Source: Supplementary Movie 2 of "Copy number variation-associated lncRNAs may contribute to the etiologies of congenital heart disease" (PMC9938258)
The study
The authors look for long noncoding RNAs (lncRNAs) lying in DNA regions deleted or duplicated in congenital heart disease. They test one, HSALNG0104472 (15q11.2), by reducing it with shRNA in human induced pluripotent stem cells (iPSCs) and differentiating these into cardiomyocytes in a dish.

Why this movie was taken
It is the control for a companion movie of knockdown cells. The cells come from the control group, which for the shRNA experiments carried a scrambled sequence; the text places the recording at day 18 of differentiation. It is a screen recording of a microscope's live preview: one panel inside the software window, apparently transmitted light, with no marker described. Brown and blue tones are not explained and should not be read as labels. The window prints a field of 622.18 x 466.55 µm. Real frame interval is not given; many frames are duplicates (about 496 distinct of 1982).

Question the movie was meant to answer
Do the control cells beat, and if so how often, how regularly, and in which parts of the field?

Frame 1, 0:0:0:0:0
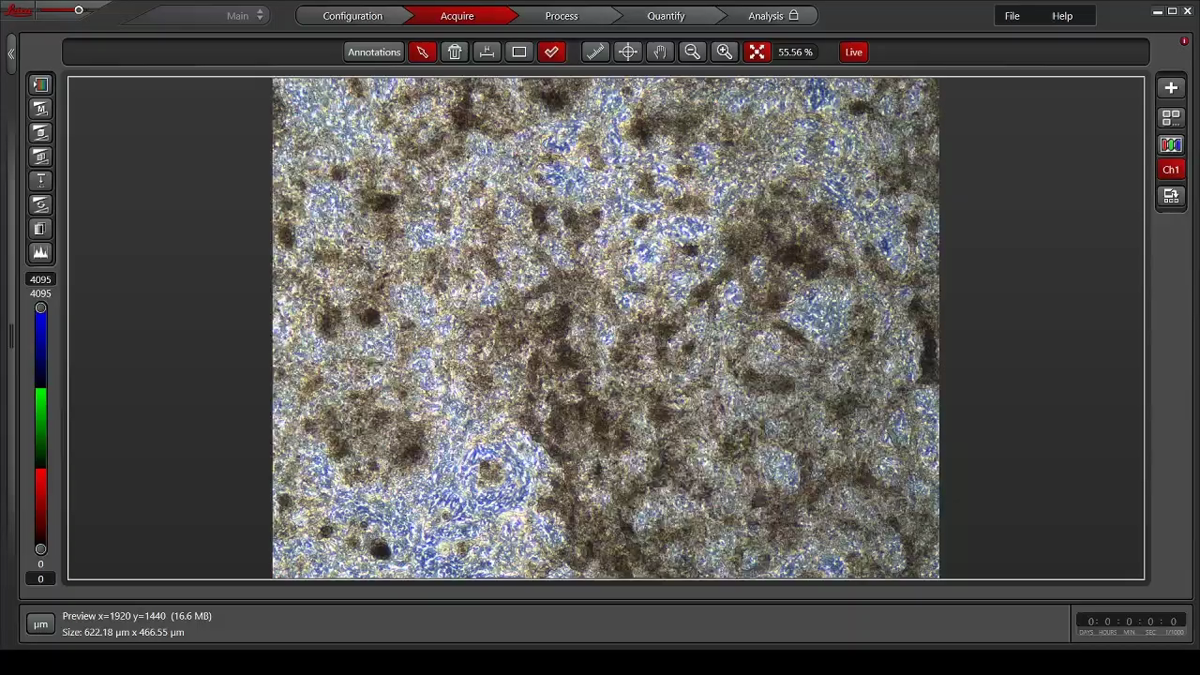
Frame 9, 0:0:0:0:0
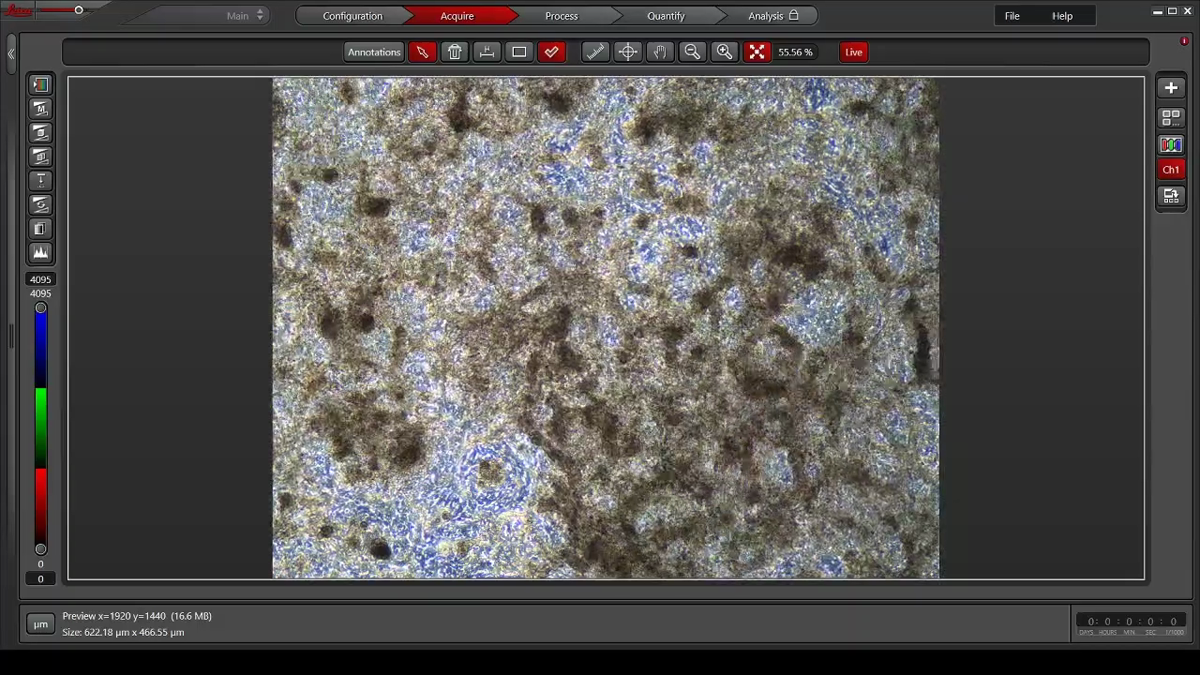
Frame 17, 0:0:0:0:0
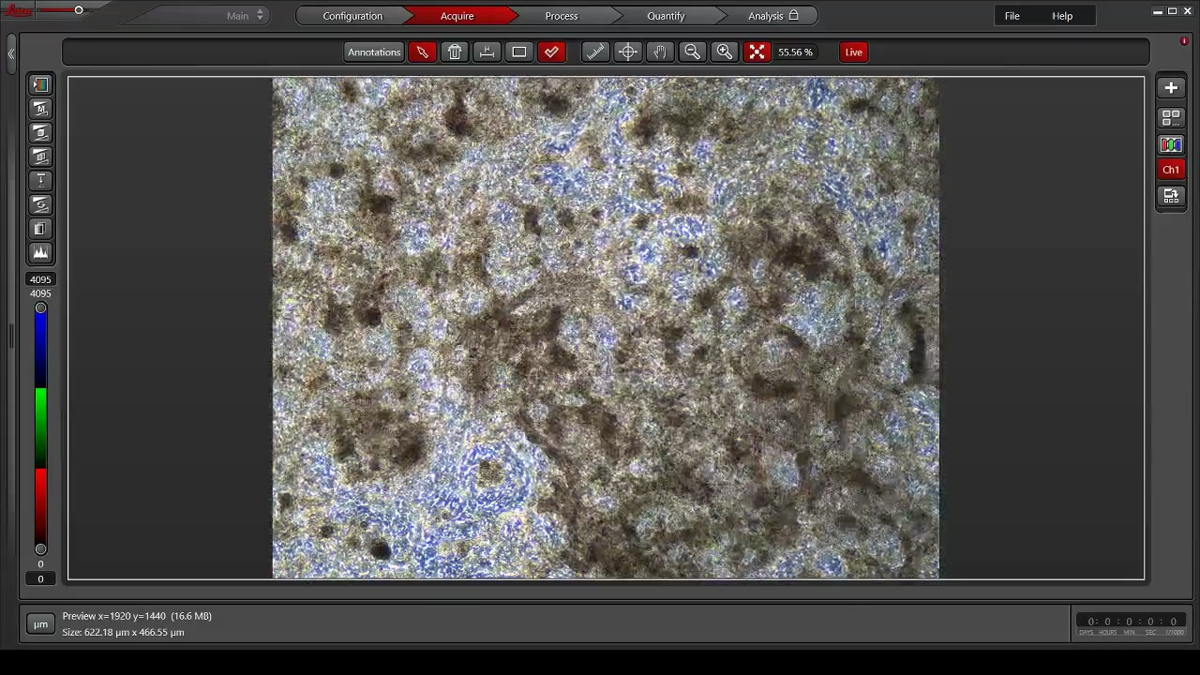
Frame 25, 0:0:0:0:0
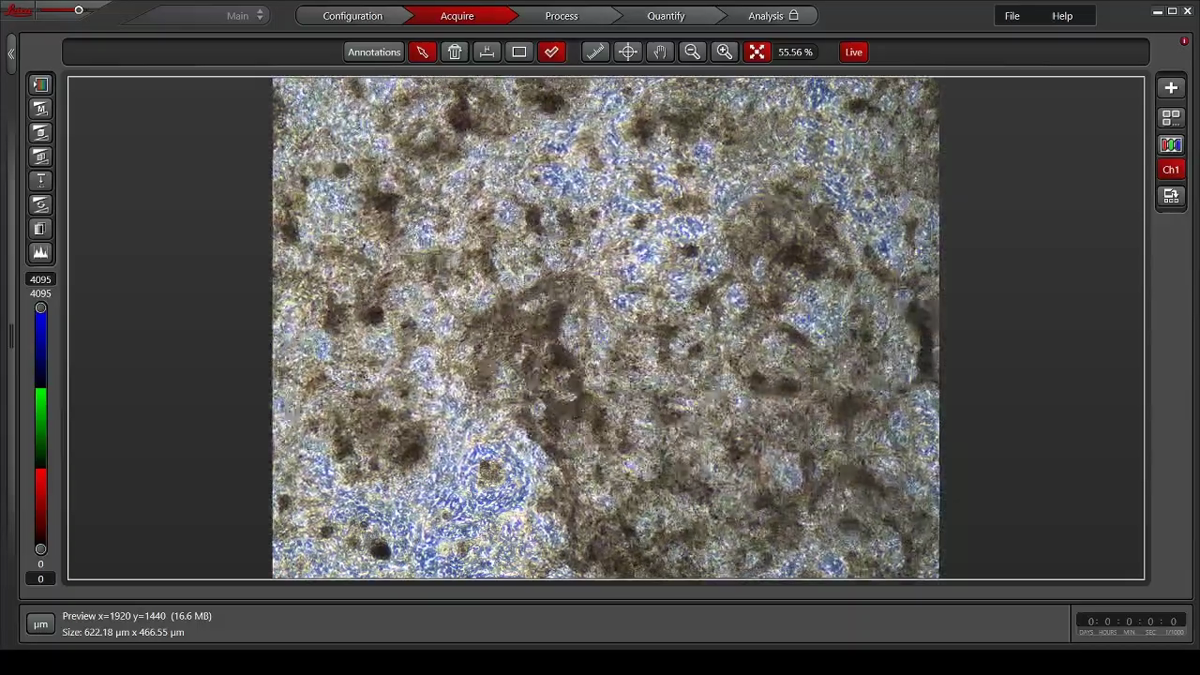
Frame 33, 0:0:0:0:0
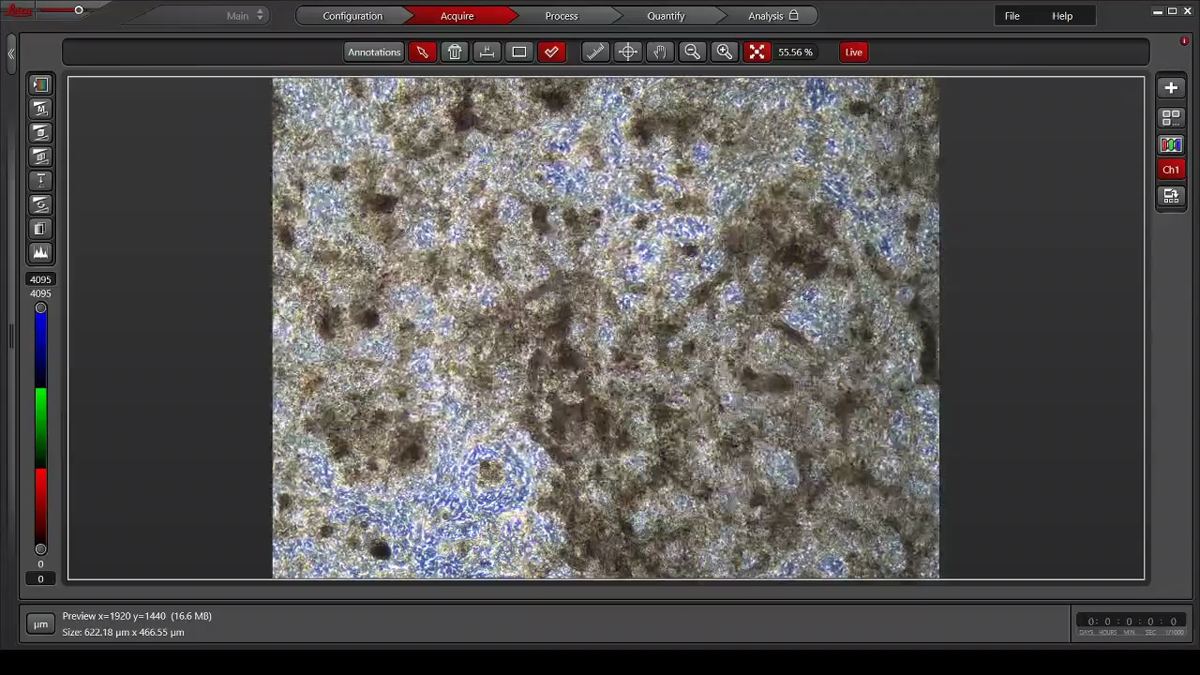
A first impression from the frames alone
The beat crosses the control sheet as a travelling wave only about 370 µm long, so more than one wave fits in a 0.62 mm field. Seen and measured earlier in this movie: the rightward swing peaks steadily later from left to right, by about 1.5 cycles across the field, in every cycle sampled. The contact sheets agree, with the tract gathered in some frames (57, 283, 736, 962) and loose in others while the bar to its right changes out of step. Established: in iPSC-cardiomyocyte sheets, action potentials normally cross such a field in milliseconds, so it should contract almost at once. The wavelength does not need the missing frame interval; only the speed does. Inference: neighbouring groups of cells seem to shorten in turn. Possible causes are almost absent gap-junction coupling, local pacemakers locked with a delay, a calcium wave passed from cell to cell, or a stretch-triggered relay in which one group's pull triggers the next, as has been proposed for early embryonic hearts. The background does not predict any of these in a control culture. The main non-biological alternative is line-by-line camera readout of a beat faster than the preview can follow.

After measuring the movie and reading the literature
Beating heart-cell sheet carries an extremely slow wave
In one filmed control dish of human stem-cell-derived heart cells, the beat does not happen everywhere at once but crosses the middle of the sheet at roughly a third of a millimetre per second, so that about one and a half waves fit in a 0.6 mm view.

Untested first: nothing here shows what carries the wave, since there is no voltage, calcium or drug recording, and there is one field per condition. The fast-camera and rotated-dish tests could not be run.

A healthy heart-cell sheet should contract almost at once over half a millimetre. Across the middle of this control sheet it does not. In 45 of 45 one-cycle windows, in each of two bands between 117 and 344 µm down, the rightward swing arrives steadily later from left to right, adding up to 1.45 and 1.57 cycles. The wavelength is about 350-370 µm. Compression follows the same order. The top and bottom bands are less clean: the lag exceeds one cycle in only 33/45 and 21/45 windows and is monotone in 12/45 and 20/45, where parts barely move. The rhythm varies by 1.4%. If the file runs at 30 frames per second, consistent with the authors' 57 beats per minute, the wave moves at about 0.35 mm/s.

A synchronous beat pulling opposite ways, simulated with the same amplitudes, gives only zero or half-cycle delays. Shaking fails because the blue patch stays still. The control fronts lie close to the pixel columns, which would suit slow camera readout. But that readout should impose the same delays on the knockdown movie, and it does not: 47% of that field moves leftward against 1% in the control, with no correlation. Local speed there is similar, median 0.36 mm/s.

The knockdown wave follows a turning path, and its phase winds once round a point in 21 of 25 cycles at the larger rings but only 17 of 25 at the smallest. One side has a low-coherence jump. Re-entry and a hairpin path therefore both remain open.

That patches shorten in turn is inferred: amplitude holds up with distance in one middle band but falls in the upper ones, so some passive drag is possible. About 30-32% of control cells carried troponin T at day 8, though in a separate silencer experiment. Impurity is not enough: rat layers with 70% non-conducting cells still reach about half of 10-14 cm/s. The nearest opened paper, on HL1-6 cells, has about 41 mm/s, a hundred times faster.

The paper reports beat counts and no spatial pattern in what I opened. What remains new is the sub-millimetre contraction wave in this one human culture. Playback speed and mechanism remain open, and the literature search was limited.

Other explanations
1) Line-by-line camera readout. Test: one readout must give the same delays in seconds in both movies. It fails (r = -0.05; 47% against 1% leftward), assuming both used the same camera settings, which are not stated. 1.5 cycles would also need a 1.6 s readout or an impossibly fast beat. For it: control fronts lie near the pixel columns. Dish rotation not available. Likelihood 0.03.
2) Aliasing of a faster beat: adding the kept-frame rate (7.5/s) gives over 500/min. The true preview rate is unknown. Likelihood 0.01.
3) Synchronous beat with opposite pull either side of a centre: rejected by simulation. Likelihood 0.01.
4) Stage shake or ripple: rejected by the still patch. Likelihood 0.01.
5) Wrong playback speed: leaves the wavelength, changes the speed. The paper's 57 and 24/min agree with 30 frames/s within about 3%, but may have been counted from these files. Likelihood 0.1.
6) Passive drag of inactive tissue by neighbours: can shift phase locally and may contribute in the upper right. As the sole cause of a 1.5-cycle advance: 0.03.
7) Calcium relay, stretch relay or locked pacemakers: open.

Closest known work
NEAREST, opened in passages: PMC6004038. HL1-6 mouse atrial-line monolayers show spontaneous microscopic re-entry because conduction is slow. Same: small-scale waves in cultured cardiac cells from slow conduction. Differs: about 41 mm/s, roughly 100 times faster; fluorescence; mean re-entry core perimeter 1.5 mm. Left as new: a wave near 0.35 mm/s, about 0.37 mm long, in a human iPSC-derived sheet.
Others opened in passages: PMC4585316, mouse stem-cell-derived strands at 5.5 cm/s, modelled as 96-98% loss of coupling; about 150 times faster. PMC6438583, rat layers conduct up to about 75% non-conducting cells, at about half of 10-14 cm/s near the limit. PMC7210299, human iPSC-cardiomyocyte layers with unstable fronts and possible re-entry after late transfer, measured over millimetres. PMC7511828, motion-vector maps of human iPSC-cardiomyocyte sheets in which contraction starts at multiple sites, described as synchronous movement. PMC3123623, one fibroblast between myocytes slows conduction to about 0.08 m/s.
Abstract only: PMC9842683, calcium waves in damaged rat heart cells at 0.118 mm/s, closest speed but in individual permeabilised cells; PMC10850789 and PMC7031392, circulating waves in iPSC-derived closed loops or rings.

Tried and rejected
Standing-beat simulation: cannot produce the lags. Shared camera delay map: no correlation. Whole-field shake: still patch. Extra spectral peaks (33, 95, 155, 219 cycles/movie): 1.3-1.7 times local background in the field and similar in the window's buttons, treated as recording or encoding effects. Speed-energy phase was uninformative for the near-sinusoidal control (second-harmonic power ratio 0.012) and used only for the knockdown (0.047). Winding search in the control found only a small -1 patch near x = 500-550, y = 50 µm, where motion is weak; not claimed. My earlier statements that amplitude does not fade and that three row bands advance cleanly were too broad and are narrowed. The last literature search, on stretch-driven waves, was refused; mechanical relay and early embryonic hearts were poorly sampled.

